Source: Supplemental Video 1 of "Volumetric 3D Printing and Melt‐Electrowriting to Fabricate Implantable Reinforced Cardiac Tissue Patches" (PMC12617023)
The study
The authors develop a cardiac patch for defects in the ventricle wall. One part is a porous truss scaffold ("metamaterial") of photo-crosslinked polycaprolactone (PCL), made by volumetric 3D printing and designed to have different stiffness along its X, Y and Z axes. It is filled with human iPSC-derived cardiomyocytes (about 100 million per mL) in a fibrin hydrogel and cultured.

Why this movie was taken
To record movement of the cell-filled scaffold in vitro. The file has title cards on black; one begins "Clip 1: XY", probably the viewing plane, so other clips may follow. The methods describe an optical-flow analysis of such tissues: colour (hue wheel) gives direction of motion, and arrow size and opacity give its magnitude (length enlarged 25 times, 1% of pixels sampled). Whether this overlay appears here is unsure. No fluorescent marker is mentioned for this movie. Thin pins may hold the scaffold during culture. Culture day, frame interval, playback speed and scale are not given.

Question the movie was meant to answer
Does the tissue in the scaffold move, and if so, in what pattern and direction relative to the scaffold axes?

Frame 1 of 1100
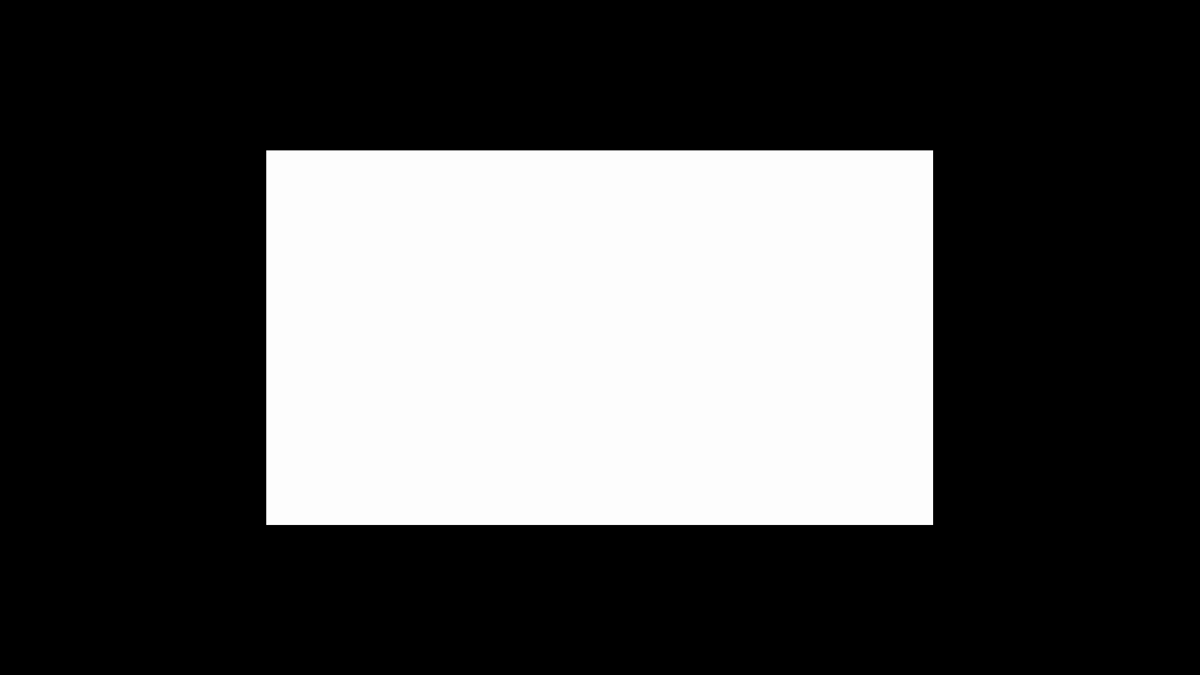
The system is a block of engineered human heart muscle: iPSC-derived cardiomyocytes, packed at about 100 million per mL in fibrin, fill the pores of a photo-crosslinked PCL truss whose stiffness differs along X, Y and Z. In cardiomyocytes generally, an action potential opens L-type calcium channels, the entering calcium releases more from the sarcoplasmic reticulum, and troponin then lets myosin pull on actin until calcium is pumped away and the cell relaxes. iPSC-derived cells are usually immature and often fire spontaneously. Where gap junctions join them, the impulse passes from cell to cell and they shorten nearly together. Fibrin should carry that force to the struts, which act as an elastic load: they bend most along the compliant axis and spring back during relaxation.

The experiment therefore asks whether the cells generate enough coordinated force to move tissue and scaffold, and whether the truss geometry steers that movement. Rhythmic displacement that returns to rest would indicate beating, whereas uniform drift of the whole construct would suggest passive motion.

The tissue's present state is unknown, because this opening frame is a blank panel with no cells, struts or motion arrows in view; it says nothing yet about contraction or rest.

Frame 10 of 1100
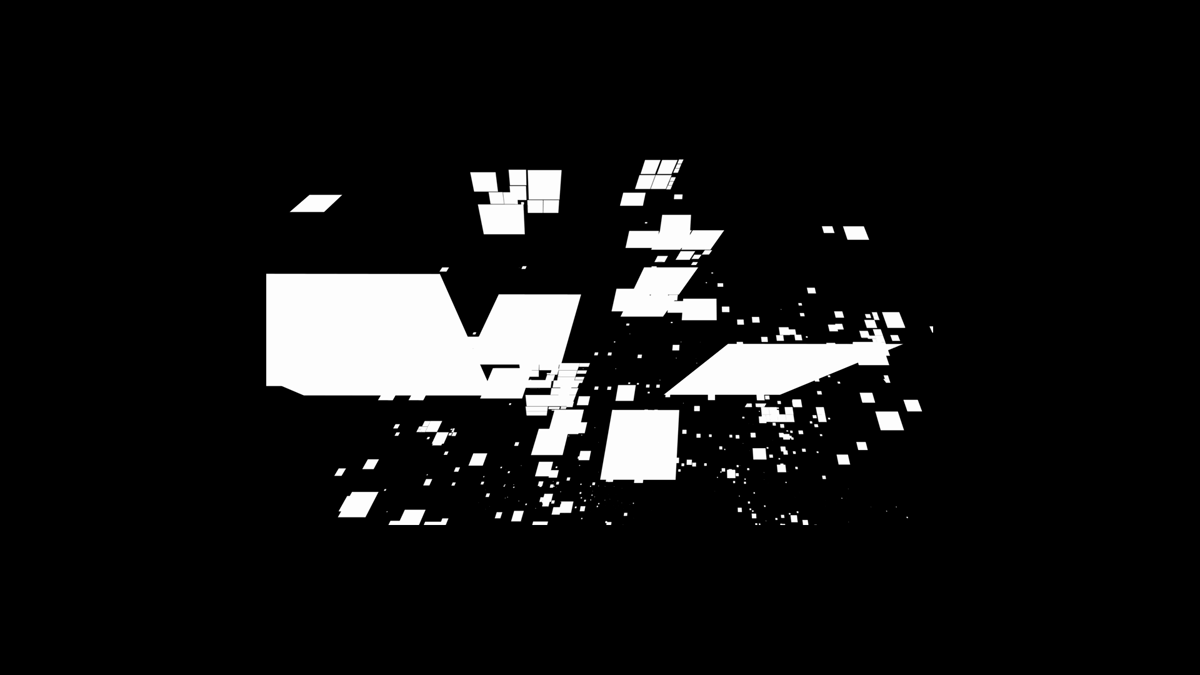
The heart tissue has still not come into view, so its cardiomyocytes can be called neither beating nor quiet. The blank panel breaks into flat, featureless, straight-edged pieces that scatter and never recoil, which is almost certainly an edited title transition and not rupture of the fibrin or the PCL truss.

Living muscle in this scaffold should behave differently. Its cells would pull through fibrin that stays attached to the struts, so neighbouring regions should shift together by small amounts and return as calcium is cleared and the elastic struts recoil. None of that appears here, so this interval gives no evidence about contraction, its rhythm or its direction relative to the scaffold axes.

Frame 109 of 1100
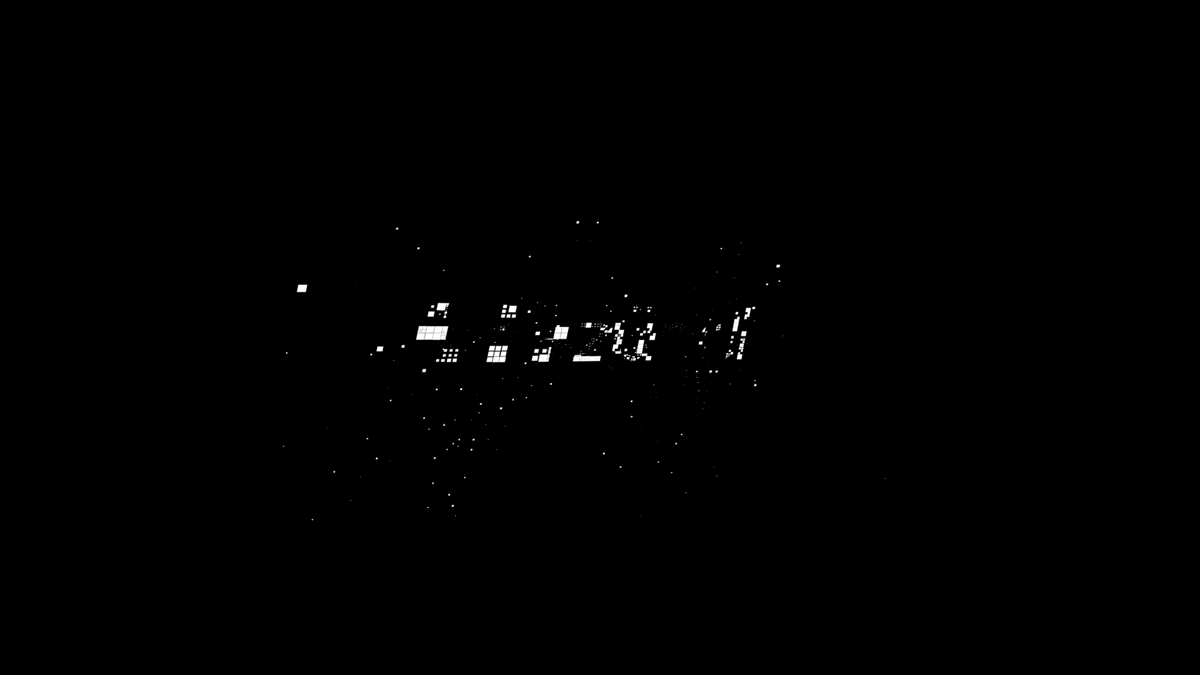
The heart tissue is still out of view, so whether its cardiomyocytes are beating or resting remains unknown. The fragments gather into the ETH Zürich logo, hold still and then break apart again, which confirms an edited opening sequence.

This single gather-and-disperse cycle must not be read as contraction and relaxation: no cells, fibrin or PCL struts take part, so it carries no information about force, rhythm or scaffold axis. The tissue's behaviour can be judged only once the construct itself appears.

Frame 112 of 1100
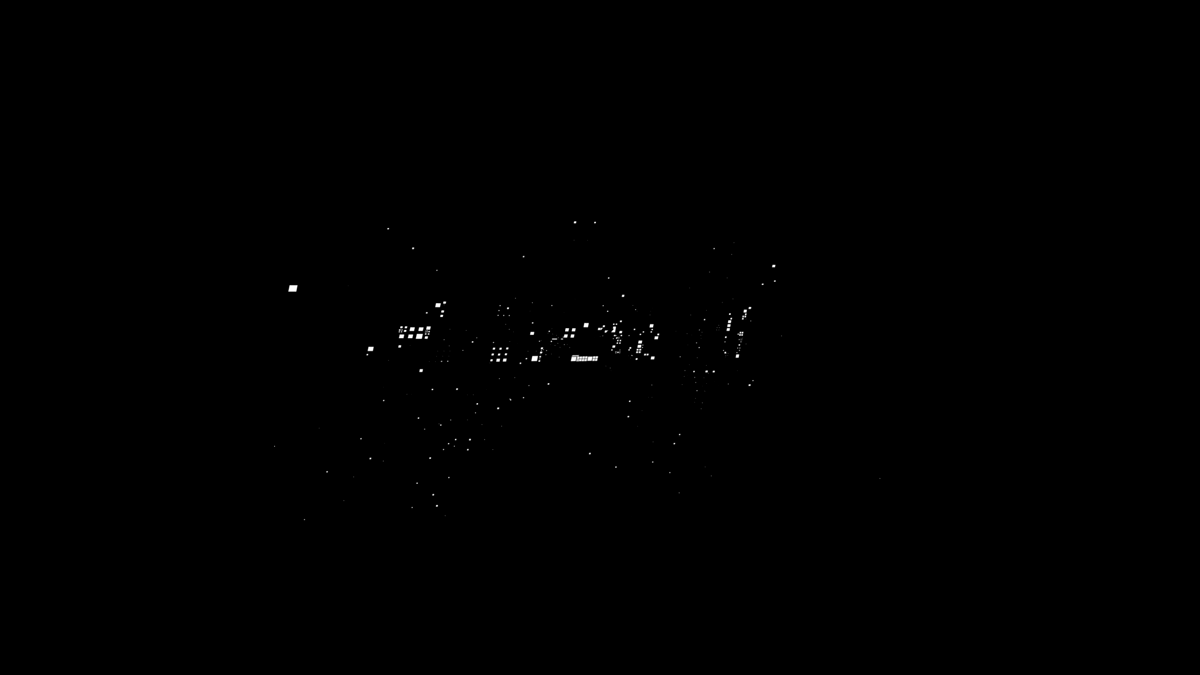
The heart tissue remains out of view, so these three frames add nothing about whether its cardiomyocytes are beating or how the truss steers their pull. Only the title's remnants change: they shrink and drift outward without reversing, as expected while the logo finishes dispersing.

The scattered specks could be mistaken for single cells or debris shed from the construct, but they are leftovers of the lettering, so they say nothing about cell survival or about how well fibrin holds the cells in the pores. Contraction, its rhythm and its direction relative to the scaffold axes all stay untested until the construct appears.

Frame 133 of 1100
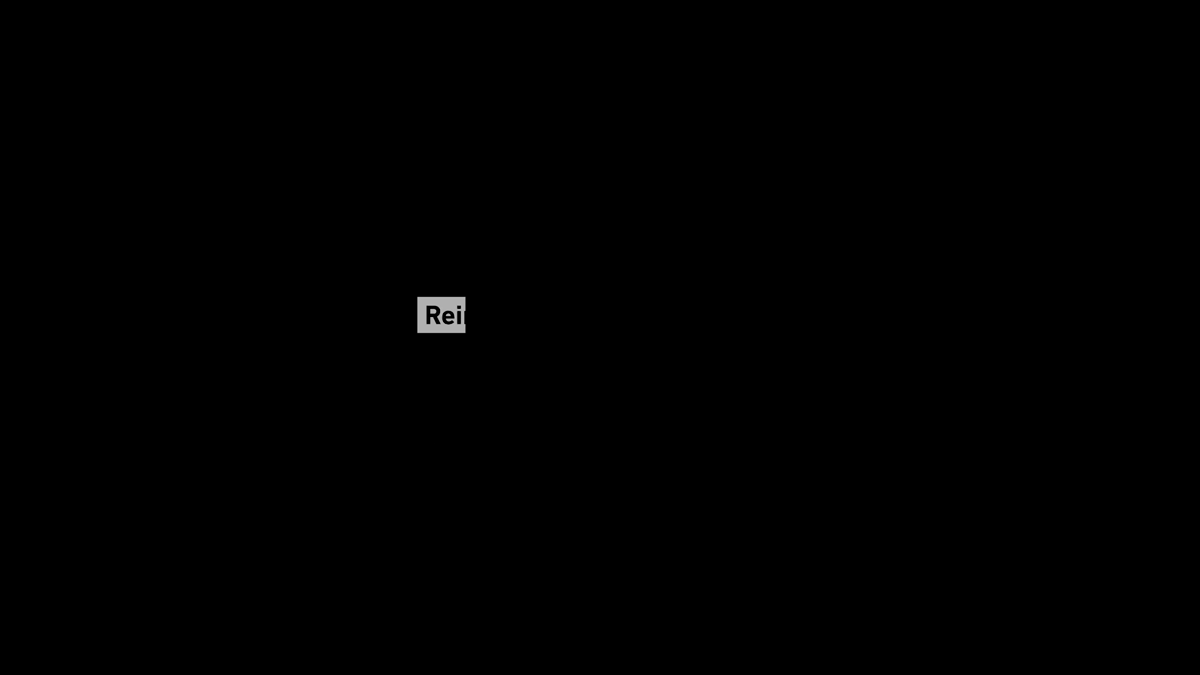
The engineered heart muscle is still not in view, so nothing can be said about whether its cardiomyocytes are contracting, resting or alive. The last logo fragments fade, and new blocks join into a label that starts to spell "Rei". This one-way assembly is another edited title and not tissue compaction or a beat.

If the word is "Reinforced", which is only a guess from three letters, it would fit the scaffold's purpose. A ventricular patch must withstand blood pressure that soft, cell-laden fibrin alone probably could not bear, so the PCL truss would carry that load. That creates a trade-off: struts stiff enough to protect the wall also resist the small forces that immature iPSC-derived cells produce. Whether these cells can visibly deform the construct, and along which axis, remains untested here.

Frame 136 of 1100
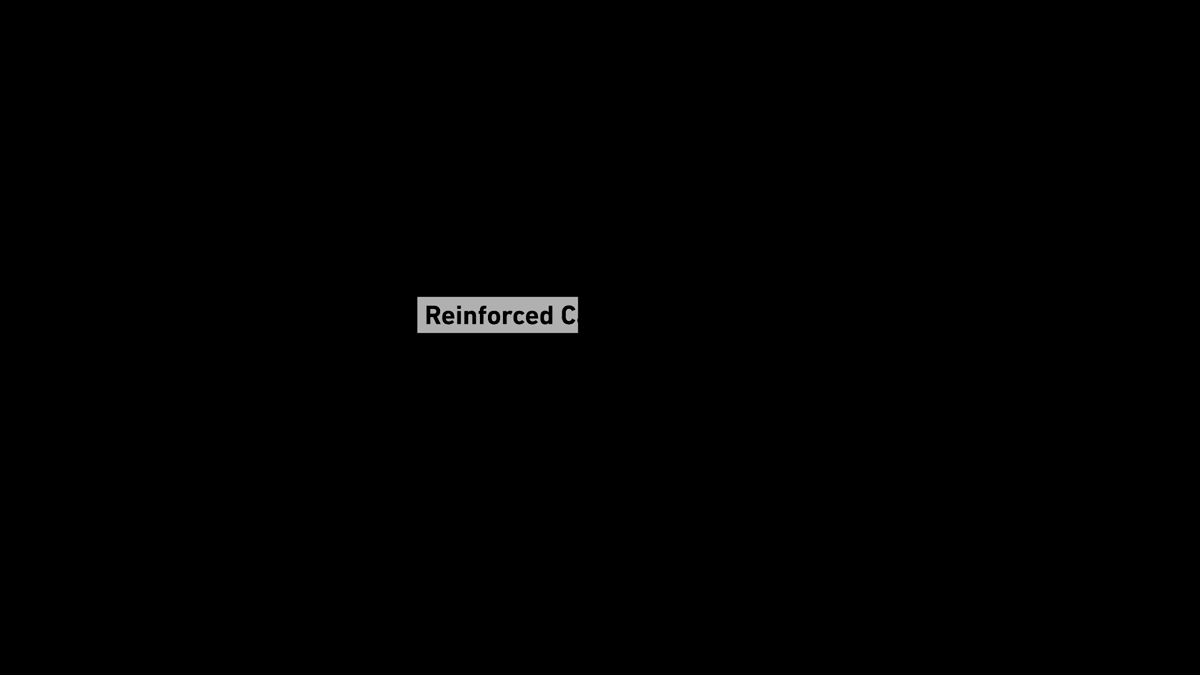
The engineered heart muscle is still out of view, so its cardiomyocytes cannot yet be scored as beating or quiet. The title now reads "Reinforced C…", which confirms my earlier guess at "Reinforced"; the next word is probably "Cardiac", given the patch this study describes.

The name states the design's intent and is not evidence that the reinforcement works. In ventricular patches generally, reinforcement has to limit bulging and suture pull-out under each pressure pulse, while leaving the muscle free enough to shorten. A truss with unequal stiffness along its axes could do both, by bearing load along stiff directions and yielding along compliant ones. If so, the tissue should move more along the compliant axis once it appears, unless pins or uneven cell filling dominate. No cell, strut or motion arrow is visible yet to test that.

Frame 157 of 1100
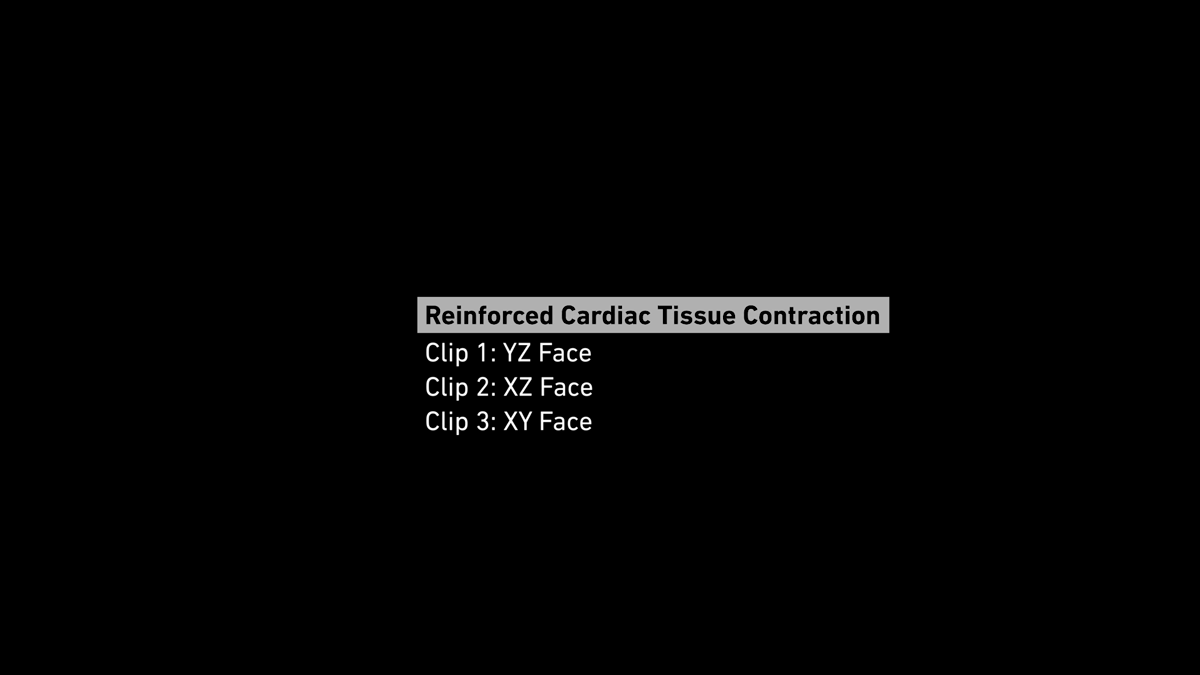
The heart muscle has still not been shown, but the finished title says what will be tested: "Reinforced Cardiac Tissue Contraction", viewed on the YZ, XZ and XY faces in turn. The authors thus call the movement contraction; the frames have yet to show it. "Cardiac" bears out my earlier guess, while the first clip is the YZ face, not XY as the background suggested.

Three faces matter because cardiomyocytes shorten in three dimensions, whereas each view captures only motion within its own plane. Each scaffold axis appears in two views, so a compliant direction should show larger displacement in both faces containing it. Agreement would support steering by the truss; disagreement could come from pins, uneven cell filling or cells aligned differently near each surface. If the faces were filmed separately, differences in beat strength between recordings could also mimic anisotropy.

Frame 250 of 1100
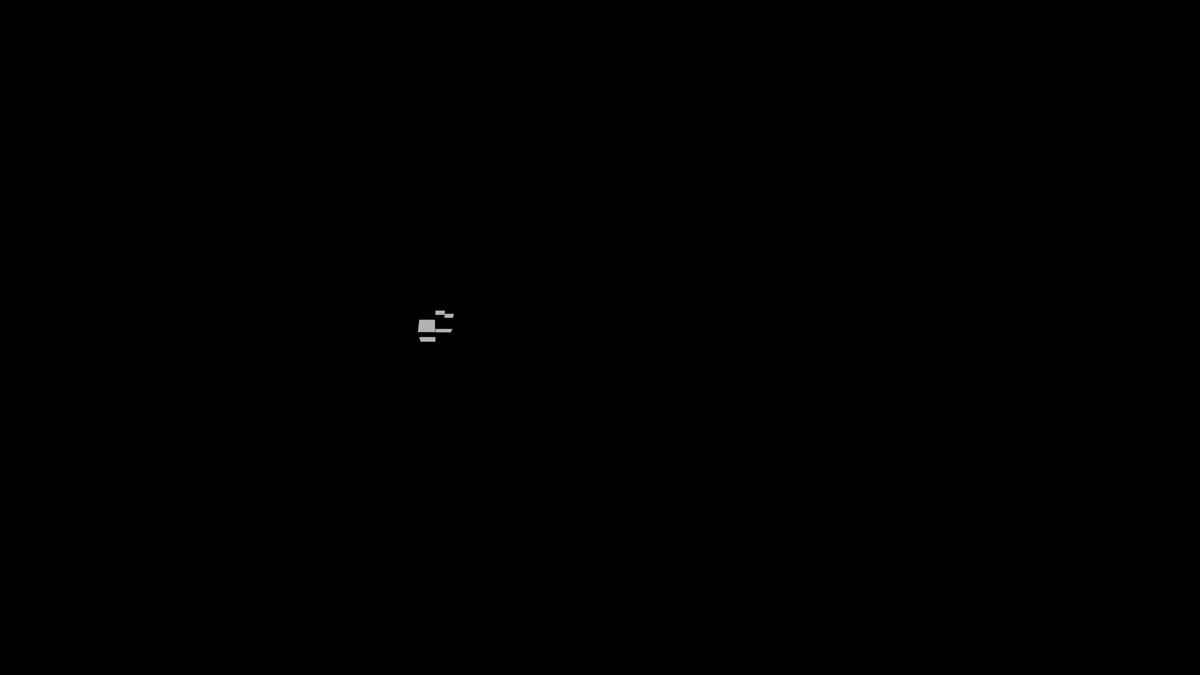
The engineered heart muscle is still out of view, so its cardiomyocytes cannot be scored as contracting or resting. The finished title has gone, and after an empty frame a few angular pieces appear, so they belong to a new card. They are not tissue, and their movement says nothing about force, rhythm or scaffold axis.

The three clips announced so far all show reinforced tissue, which limits what they can prove. They could reveal whether the cells deform the construct and along which axis. Without matching muscle in fibrin alone, or a truss of equal stiffness in all directions, they could not show how much shortening the PCL struts hold back, or that the truss, and not cell alignment or pinning, sets the direction.

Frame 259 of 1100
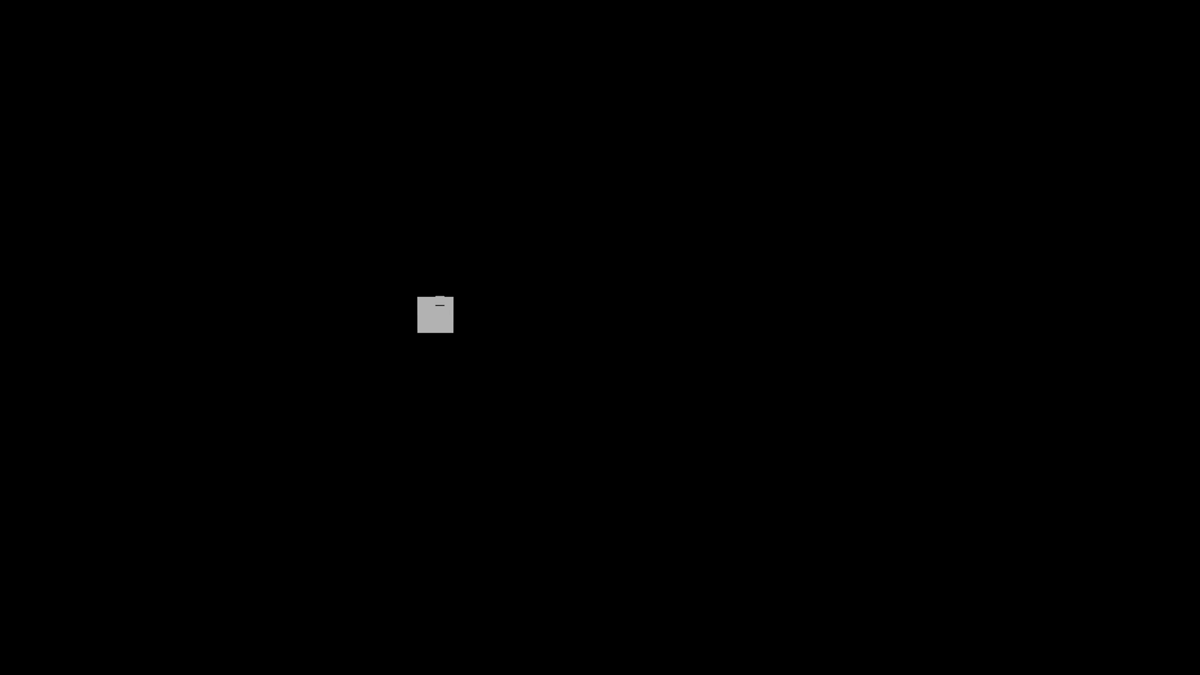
The engineered heart muscle is still out of view, so its cardiomyocytes cannot be scored as contracting or resting. The loose pieces from the last note close up into one solid square and do not spring back. They are therefore the start of a new title graphic, probably the card for the first clip, and not the remains of the old one. The square is not a scaffold pore or a block of tissue, and its filling-in is not fibrin being compacted by cells.

When the muscle does appear, the unknown frame interval and playback speed will limit what can be read from it. Repeated shortening and recoil, its direction, and whether regions move together could still be judged. Beat rate and the true speeds of contraction and relaxation, which in cardiomyocytes depend partly on how fast calcium is cleared, could not.

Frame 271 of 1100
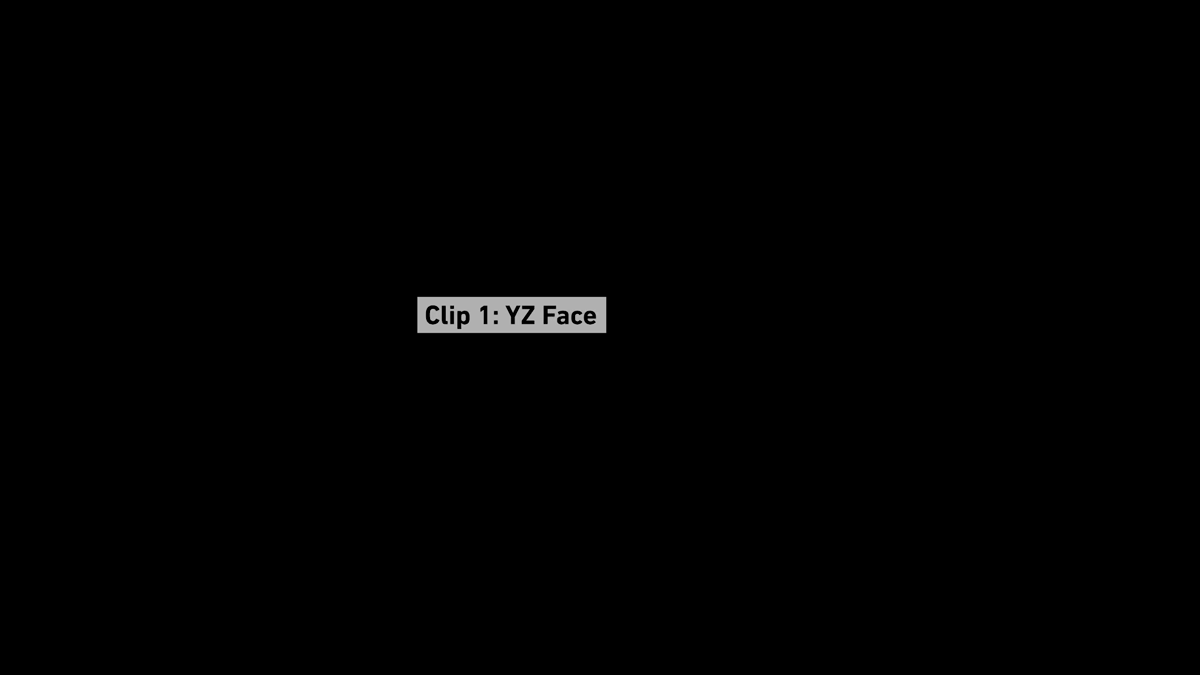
The engineered heart muscle is still out of view, so whether its cardiomyocytes are contracting or resting remains untested. The growing label now reads "Clip 1: YZ Face", which confirms that the earlier square was the start of the first clip's card.

This face will show the muscle's movement along Y and Z but not directly along X, where shortening could appear only as struts shifting in and out of focus. Muscle cells keep nearly constant volume when they contract, so cells shortening along one axis must thicken across it. The tissue could therefore pull inward along Y while bulging along Z, or the reverse, and outward motion would not by itself mean relaxation. Inward motion along both axes would suggest cells pulling in several directions, bulging along X, or fluid squeezed from the fibrin. The label does not say which of Y or Z is more compliant, so no direction can yet be predicted.

